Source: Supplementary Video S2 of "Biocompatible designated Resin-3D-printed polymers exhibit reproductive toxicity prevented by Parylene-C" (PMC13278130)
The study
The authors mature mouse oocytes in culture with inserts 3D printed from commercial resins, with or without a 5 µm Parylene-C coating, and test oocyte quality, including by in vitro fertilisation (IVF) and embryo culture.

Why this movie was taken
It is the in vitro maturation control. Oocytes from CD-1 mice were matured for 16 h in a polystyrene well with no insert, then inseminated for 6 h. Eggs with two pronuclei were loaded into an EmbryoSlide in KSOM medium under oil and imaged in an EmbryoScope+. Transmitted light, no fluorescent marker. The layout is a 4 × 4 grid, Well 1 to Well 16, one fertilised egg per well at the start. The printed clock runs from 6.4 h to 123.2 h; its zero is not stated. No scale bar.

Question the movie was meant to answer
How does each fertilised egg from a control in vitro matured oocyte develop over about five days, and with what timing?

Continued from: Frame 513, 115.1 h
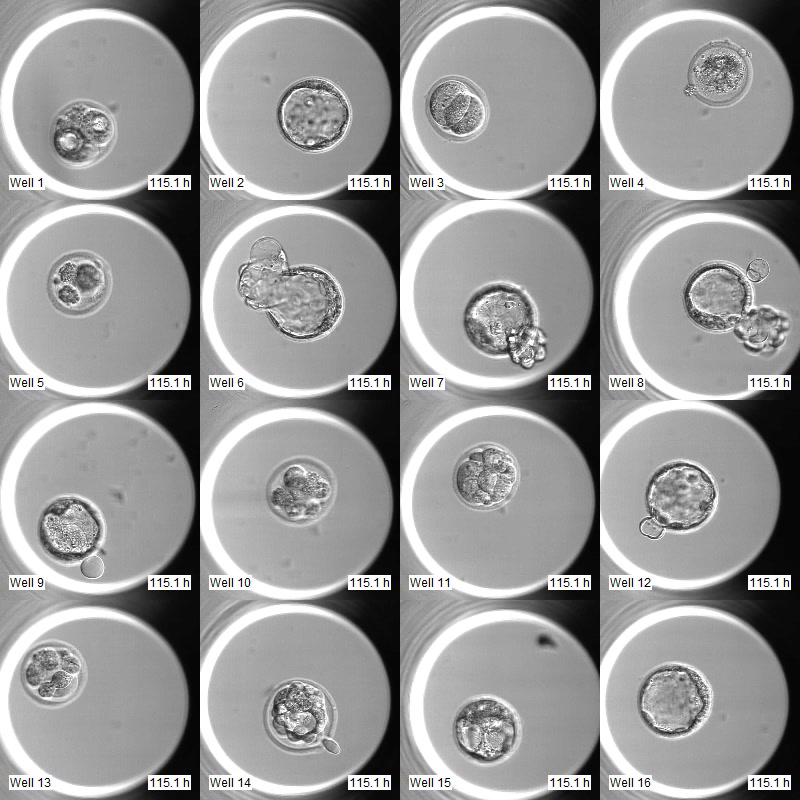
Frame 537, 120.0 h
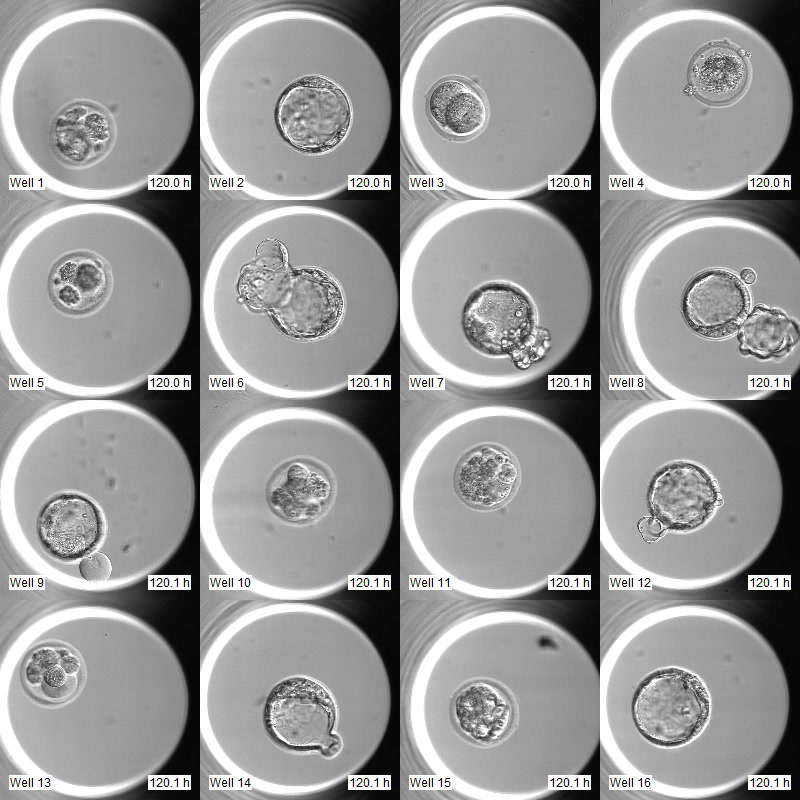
Active pumping keeps re-inflating the blastocysts, as Well 14 shows. Collapsed at 115.1 h, it regains a cavity by about 117 h and a large one by 118.6 h, then bulges through its existing exit, with the bulge now continuous with the embryo wall. Its trophectoderm evidently resealed, and the gap offers the path of least resistance. Wells 9 and 12 contract around 117.5 h and refill. Well 12's bleb shrinks with it, but Well 9's does not, in keeping with a sealed vesicle; Well 12 gains a tiny second protrusion by 118.6 h.

Hatching has slowed. Well 6 stays wedged halfway out, its outermost lobe shrinking. Well 8's external mass becomes a broad ring of rounded cells around a paler centre, perhaps an outside vesicle of trophectoderm. Well 2 dips near 118.8 h and refills, Well 16 keeps expanding, and Well 15 loses its cavity and shrinks from its zona.

Well 11 turns granular and loses its compartments, so even if they were cells, it is probably now degenerating. Well 1 dies abruptly in two steps: its cells on one side collapse to granular debris by 115.9 h, and the large vacuole's cell follows between 116.4 and 116.6 h, so rupture is more likely than resorption. Well 3 remains two-celled.

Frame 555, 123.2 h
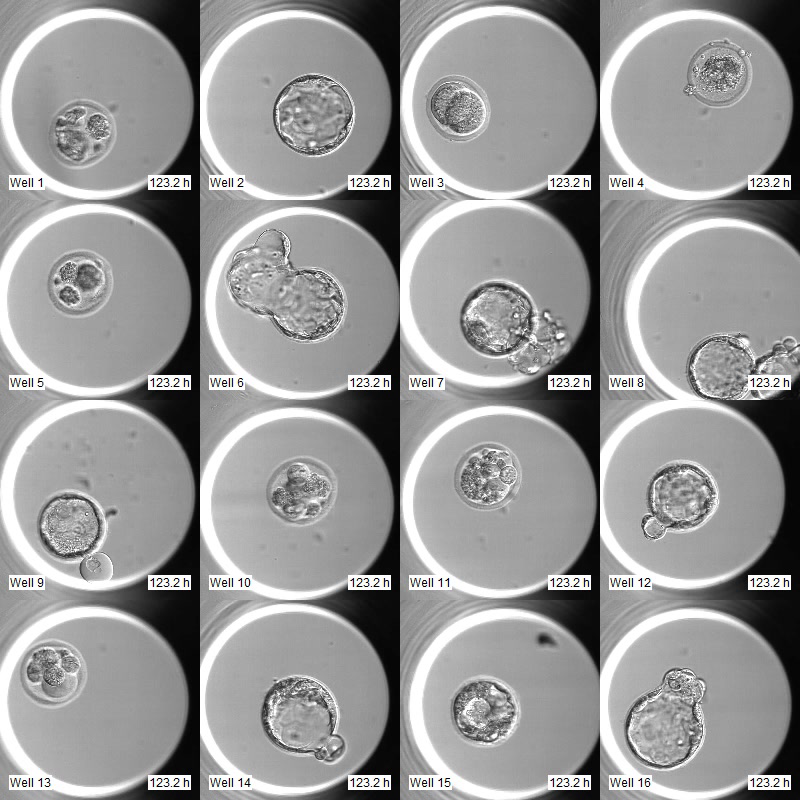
Well 16 has now breached its zona. A small bulge appears around 121 h, widens quickly until 123.0 h, then becomes lobed and shorter within one frame, by 123.2 h. The still-expanded blastocoel lies behind a broad neck, suggesting that pressure pushes out trophectoderm, which then contracts or leaks. Well 12's protrusion swells, shrinks, swells again and shrinks, finally alongside contraction of the whole embryo, so its fluid space is probably connected to the blastocoel. Well 6's external lobes re-expand through its wide opening. Well 7's outside lobes turn broad and clear again, as after their earlier contractions. Well 15 regains a small cavity, while Well 8 drifts partly out of view.

Well 11 again shows distinct rounded bodies, either surviving cells or fragments; Well 3 ends two-celled.

Nine of sixteen zygotes formed blastocysts and seven breached the zona, but none visibly escaped it completely. Maturation without an insert therefore supported blastocyst formation in most eggs, with variable timing; this movie cannot identify why the others failed.

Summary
Maternal stores drive the zygote's first mitosis, and in mouse generally the embryonic genome then takes over at the two-cell stage. Twelve of the sixteen zygotes cleaved between 16.7 and 18.8 h, the rest by about 20 h. After a long second cycle, many embryos cleaved again between about 39 and 50 h, less synchronously. The leaders passed third cleavage by about 57 h and compacted by 62 to 64.5 h, probably through cell adhesion and cortical tension. Well 4's two blastomeres instead fused into one cell at about 53.5 h.

Outer cells then became a fluid-pumping trophectoderm. Clear cavities appeared from 84.7 h in Well 8 to about 104 h in Well 9, giving nine blastocysts. Most filled over hours and lost volume within a frame or two, so the epithelium leaked or contracted and then resealed. From 91.3 h, blastocoel pressure, perhaps with proteases, pushed trophectoderm through the zona, eventually in seven embryos. Wells 6 and 16 bulged through wide openings, while the others used narrow gaps. None visibly escaped completely. Well 3 stayed two-celled, Well 4 swelled and burst at about 103.2 h, and Wells 1, 5, 10, 11 and 13 never formed a blastocyst.

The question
Largely answered: fates are clear, and most timings can be read to within a frame or a few. Nine of sixteen fertilised eggs (Wells 2, 6, 7, 8, 9, 12, 14, 15 and 16) became blastocysts, and all but Wells 2 and 15 breached the zona. The 49.2 h frame shows four-cell embryos beside two-celled ones; 94.6 h shows cavities in Wells 6, 7, 8, 12 and 14; 109.4 h shows all nine cavitated; and 123.2 h shows the protrusions and the seven failures. Stacked blastomeres hide some cell counts, and the clock's zero is unstated, so times are relative. In the paper's companion movie of eggs matured in vivo, all sixteen cavitate and about six leave the zona by 120.7 h. Earlier work also found fewer blastocysts and less synchrony after in vitro maturation (23% against 84%; PMC4294880). Sixteen eggs per movie, possibly from different batches, cannot prove that maturation in culture caused the failures.

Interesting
1. First-cleavage time sorted the fates. The seven earliest (by 17.4 h) all made blastocysts; the five latest (Wells 10, 13, 3, 11 and 5, at 18.8 h or later) all failed. Poor cytoplasmic maturation or weak genome activation could explain this. It is not a rule: one late cleaver in the in vivo movie (about 20.6 h) still made a blastocyst. Test it by timing more embryos and labelling nascent RNA at the two-cell stage.

2. Vacuoles came in two ways. In Wells 1 and 11 they appeared by 62 to 64 h, some 20 h before any blastocoel, so stress or degeneration is the better reading. In Well 4's fused single cell they appeared at about 86 h, as leaders cavitated, and swelled the cell until it stretched the zona. Single-celled mouse embryos do this with Na⁺/K⁺-ATPase on the vacuole membranes (PMC8096435), so a fluid programme running without cell number is likely there. Test with ouabain, CDX2 and Na⁺/K⁺-ATPase staining, and viability dye.

3. Narrow, sometimes multiple exits (Wells 8 and 12) suggest weak sites in the zona. Well 4's leaks add little, because swelling had stretched its zona first. Narrow and double exits also occur in the in vivo movie, so they are not special to in vitro maturation. Test by probing zygote zonae with fluorescent beads and inhibiting proteases.

